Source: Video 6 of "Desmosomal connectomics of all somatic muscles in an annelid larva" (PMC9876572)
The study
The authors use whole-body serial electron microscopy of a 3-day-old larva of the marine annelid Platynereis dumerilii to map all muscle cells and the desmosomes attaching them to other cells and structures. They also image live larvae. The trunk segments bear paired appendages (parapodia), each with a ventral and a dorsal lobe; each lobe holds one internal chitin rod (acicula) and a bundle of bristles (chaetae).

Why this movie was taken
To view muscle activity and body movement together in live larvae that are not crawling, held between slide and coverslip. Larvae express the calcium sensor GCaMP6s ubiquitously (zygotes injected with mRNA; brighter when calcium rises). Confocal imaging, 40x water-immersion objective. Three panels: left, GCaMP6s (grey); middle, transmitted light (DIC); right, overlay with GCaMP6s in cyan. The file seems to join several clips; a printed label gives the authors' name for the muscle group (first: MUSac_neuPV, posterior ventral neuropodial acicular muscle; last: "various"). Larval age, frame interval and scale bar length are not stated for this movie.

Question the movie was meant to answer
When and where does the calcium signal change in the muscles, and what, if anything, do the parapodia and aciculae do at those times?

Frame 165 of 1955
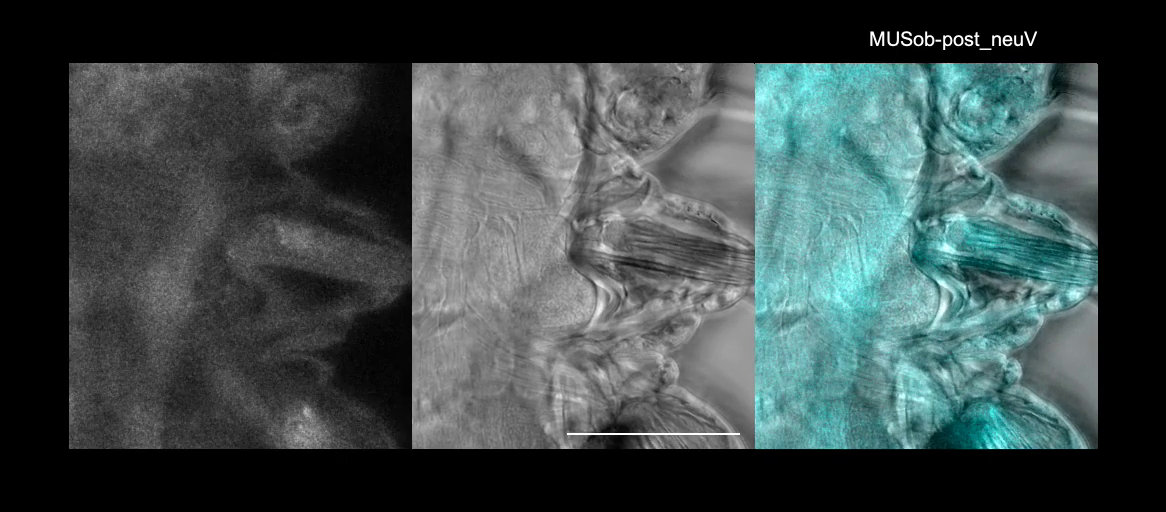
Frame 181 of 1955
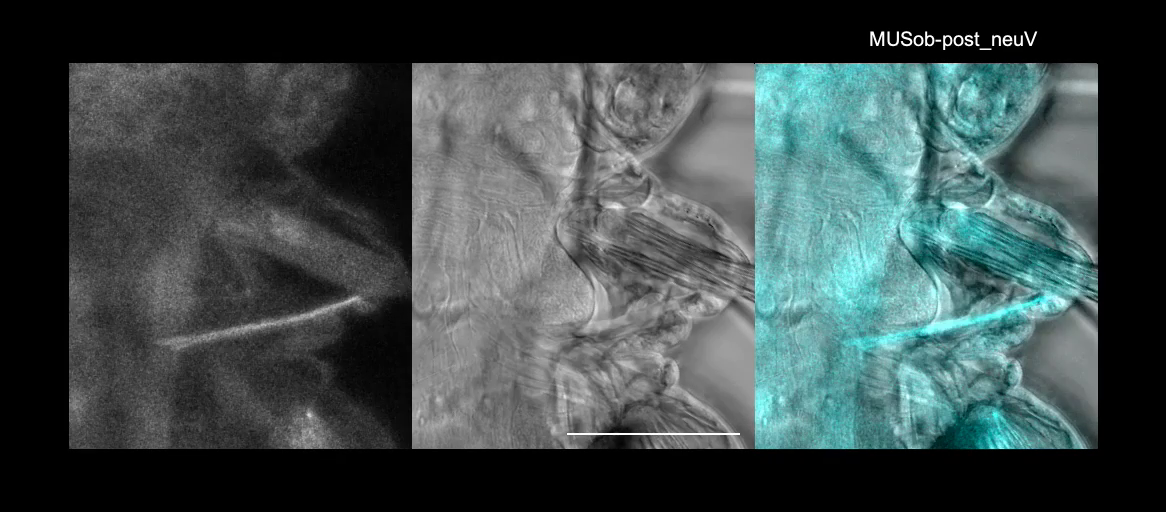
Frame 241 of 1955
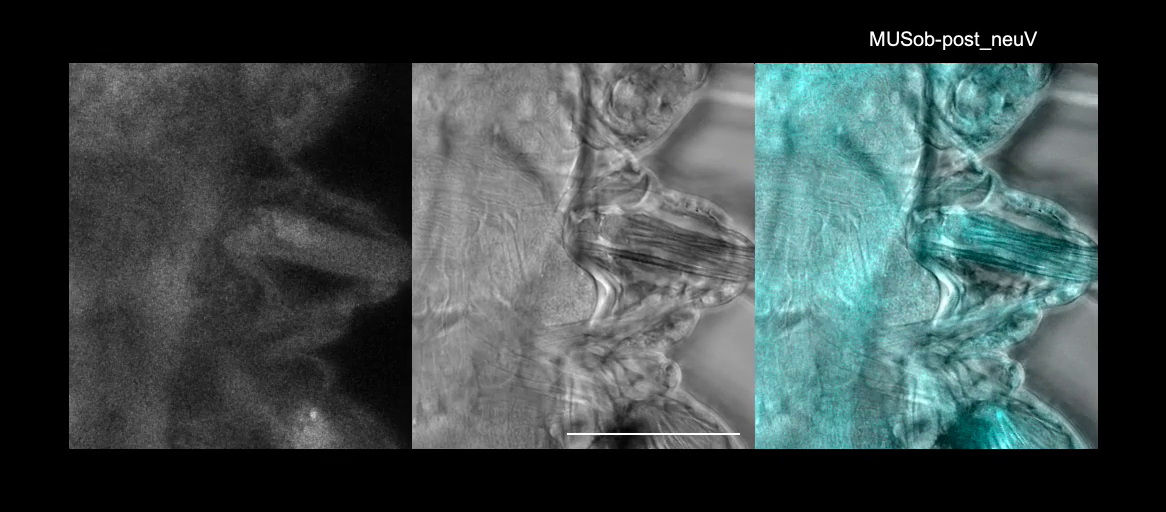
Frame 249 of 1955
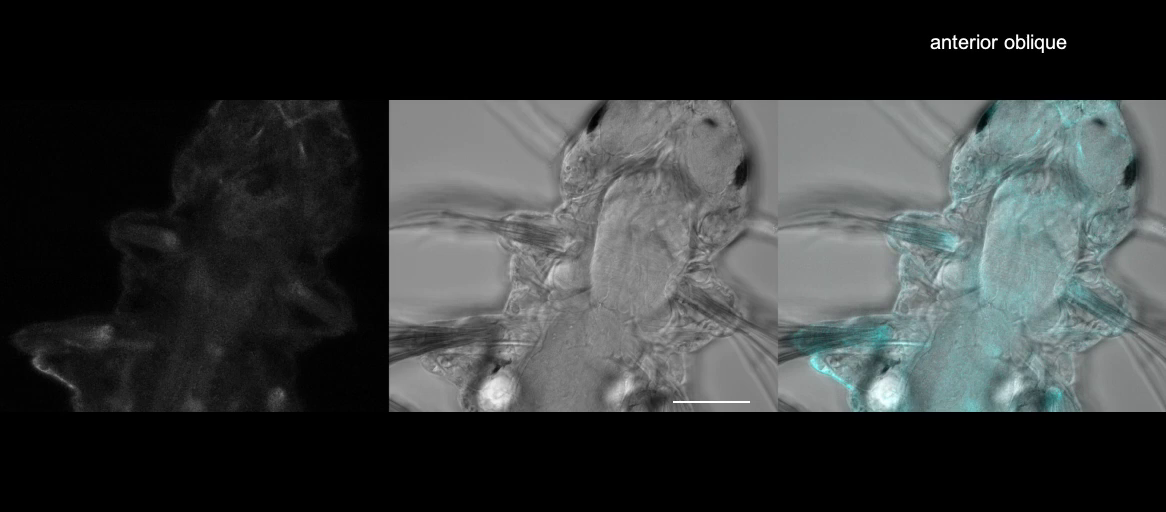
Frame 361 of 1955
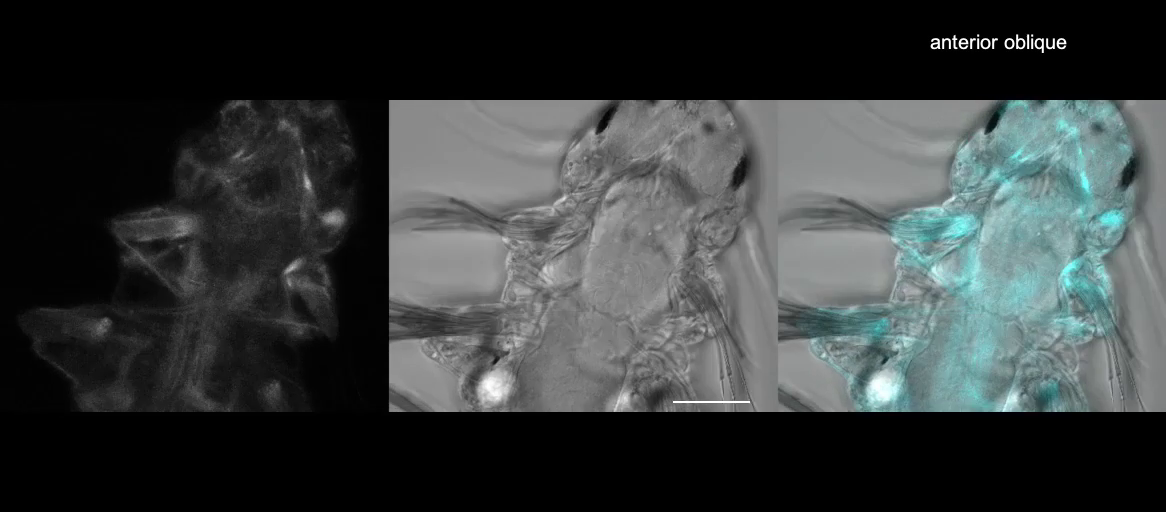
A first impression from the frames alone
The chaetal sac itself brightens during strokes, so its signal is not purely resting baseline. The notes treat sac fluorescence as baseline. In the close-ups, however, the sac's inner end is brighter at 168 than at 165 or 224, both front sacs are much brighter at 335-361 than at 249-279, and the stroking sac is brighter at 1618, 1629 and 1897 than at 1562, 1785 or 1873. The rise therefore recurs with movement across clips. Inference: muscles wrapped around the sac may fire, follicle cells bearing desmosomes may respond to muscle pull with a calcium rise, or sac tissue may be compressed or rotated into focus. A mechanical response of the attachment cells would be new relative to the background.

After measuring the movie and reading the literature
Inner bristle sac brightens in backward strokes
In all eight backward strokes counted in one worm larva, the inner end of the bristle sac brightened at least a little, most likely because known muscles attached to the sac were firing, but only one clip shows the muscle-like strands and the movie cannot rule out a focus change or a response of the sac cells themselves.

What cannot be tested comes first: the movie has no reference dye and its sensor is in all cells, so the cell type that brightens is not shown.

The chaetal sac is the pocket of follicle cells holding the bristles; small muscles run along it and insert at its inner end. The first reader saw it brighten in strokes. That is confirmed. In the last clip the inner third of the right front sac rose above baseline + 3 sd in 8 of 8 backward strokes, by 5 to 50 grey units. Five of these are well tracked, and in them the outer third moved by at most about 4 units. The single posterior oblique stroke goes from 76 (72-79) to 103 (91-112) under axis jitter, and the left sac in the anterior oblique clip from 32 to 113, there with a body-wide rise.

Muscle on the sac is the most likely source (about 65%). In the anterior oblique clip the light resolves into two rim strands around a dimmer core. The paper draws muscles there, one named chaetal sac retractor, and infers chaetal retraction for it. But strands appear in only 1 of 3 clips; 4 of 4 basal-peak frames tested elsewhere show one broad peak. Which muscle fires is inference.

Posture and focus must contribute: the inner signal follows angle (r 0.73) and every backward stroke has it. They do not fit everything. The left sac is swung but dim at 325 and bright at 337, and at matched angles the recovering sac is brighter by more than 3 units in 9 of 12 comparisons from 4 strokes. The other 3 comparisons show little or the reverse.

A follicle-cell response to pull is not excluded (about 12%). One forward swing (1377) leaves the base unchanged at 71 against 70; the other (673) is ambiguous beside a saturated muscle. So a response to backward pull only would fit. Timing does not settle it: relative to the oblique muscle the sac peaks earlier in 3, together in 4 and later in 2 of 9 strokes.

The paper names three other muscles in its calcium results; its Figure 7I shows the sac brightening unlabelled. The nearest opened paper, PMC6294549, already reports parapodial muscle calcium during startle in this larva. What remains is a modest measurement in the clips of one movie. A two-colour recording followed in the sac's own frame, or a follicle-only sensor, would decide.

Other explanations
Rotation or shift into a brighter plane as main cause, about 20%. For: 8 of 8 backward strokes brighten; r 0.73 between angle and inner signal in well-tracked frames; the base holds a constant bright patch; DIC focus changes. Against: 9 of 12 same-angle comparisons differ by more than 3 units; 325 versus 337; outer third flat in 5 of 5 well-tracked strokes. 317 versus 361 is weak evidence, since angle differs by 13 degrees and other muscles show the plane changed.
Calcium rise in follicle cells under pull, about 12%. For: desmosomes on these cells; broad basal patch without strands in 4 of 4 tested frames; every backward stroke. Against: strands in the anterior oblique clip; no rise in 1 of 2 forward swings. Timing does not exclude it: against the oblique muscle, the sac peaks earlier in 3 of 9 strokes, together in 4, later in 2 (1273 by one image; 901 by about four images, poorly tracked), and that muscle need not be the one pulling the base.
Compression, about 2%: sac width 18 px at rest, 20 at peak.
Gain or bleaching, about 1%: nerve cord changed -2.0 to +4.5 units in the 8 strokes. A body-wide rise does add to the anterior oblique clip.

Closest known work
Nearest opened: PMC6294549 (Bezares-Calderon 2018; passages). Same larva, ubiquitous Palmi-tdTomato and GCaMP6s; reports calcium in longitudinal, oblique, axochord and parapodial muscles during startle (its Fig 7C and Video 11 not viewed). What differs: evoked startle, not spontaneous twitches; no sac signal in the passages read. PMC9876572 (source, opened): same movie and the sac muscles' anatomy, without describing sac brightening. Left as new: only the measurement that the inner sac signal rises in the backward strokes counted here. Abstract only: PMC4348511, PMC9889436, PMC8511760 (chaetae or parapodial anatomy), PMC3650001 (calcium in the stretched C. elegans spermatheca). Six searches showed no report of calcium in annelid follicle or attachment cells; this is a limited search.

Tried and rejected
Sac as pure resting baseline: rejected by moving-frame measurement. 'Some backward strokes lack the rise': withdrawn, 8 of 8 rise, one by only 5 units. Strands as the general source: narrowed to one clip. Lack of lag as evidence against a pull response: withdrawn as decisive, 2 of 9 lag. Tracker output in both forward swings: rejected because the ROI took in a ventral muscle. 997 as a no-rise stroke: it and 1005 are one backward stroke with a small rise; hand axis 75 (70-80) and 83 (76-85). Narrowing by compression: not seen. First clip as a control: by eye only, strand identity uncertain. Fixed ROIs on second-segment sacs in the last clip move with the body and were not used as controls. The outer baseline for the 901 stroke (53 to 68) reflects slow drift in a poorly tracked stretch and was not interpreted.

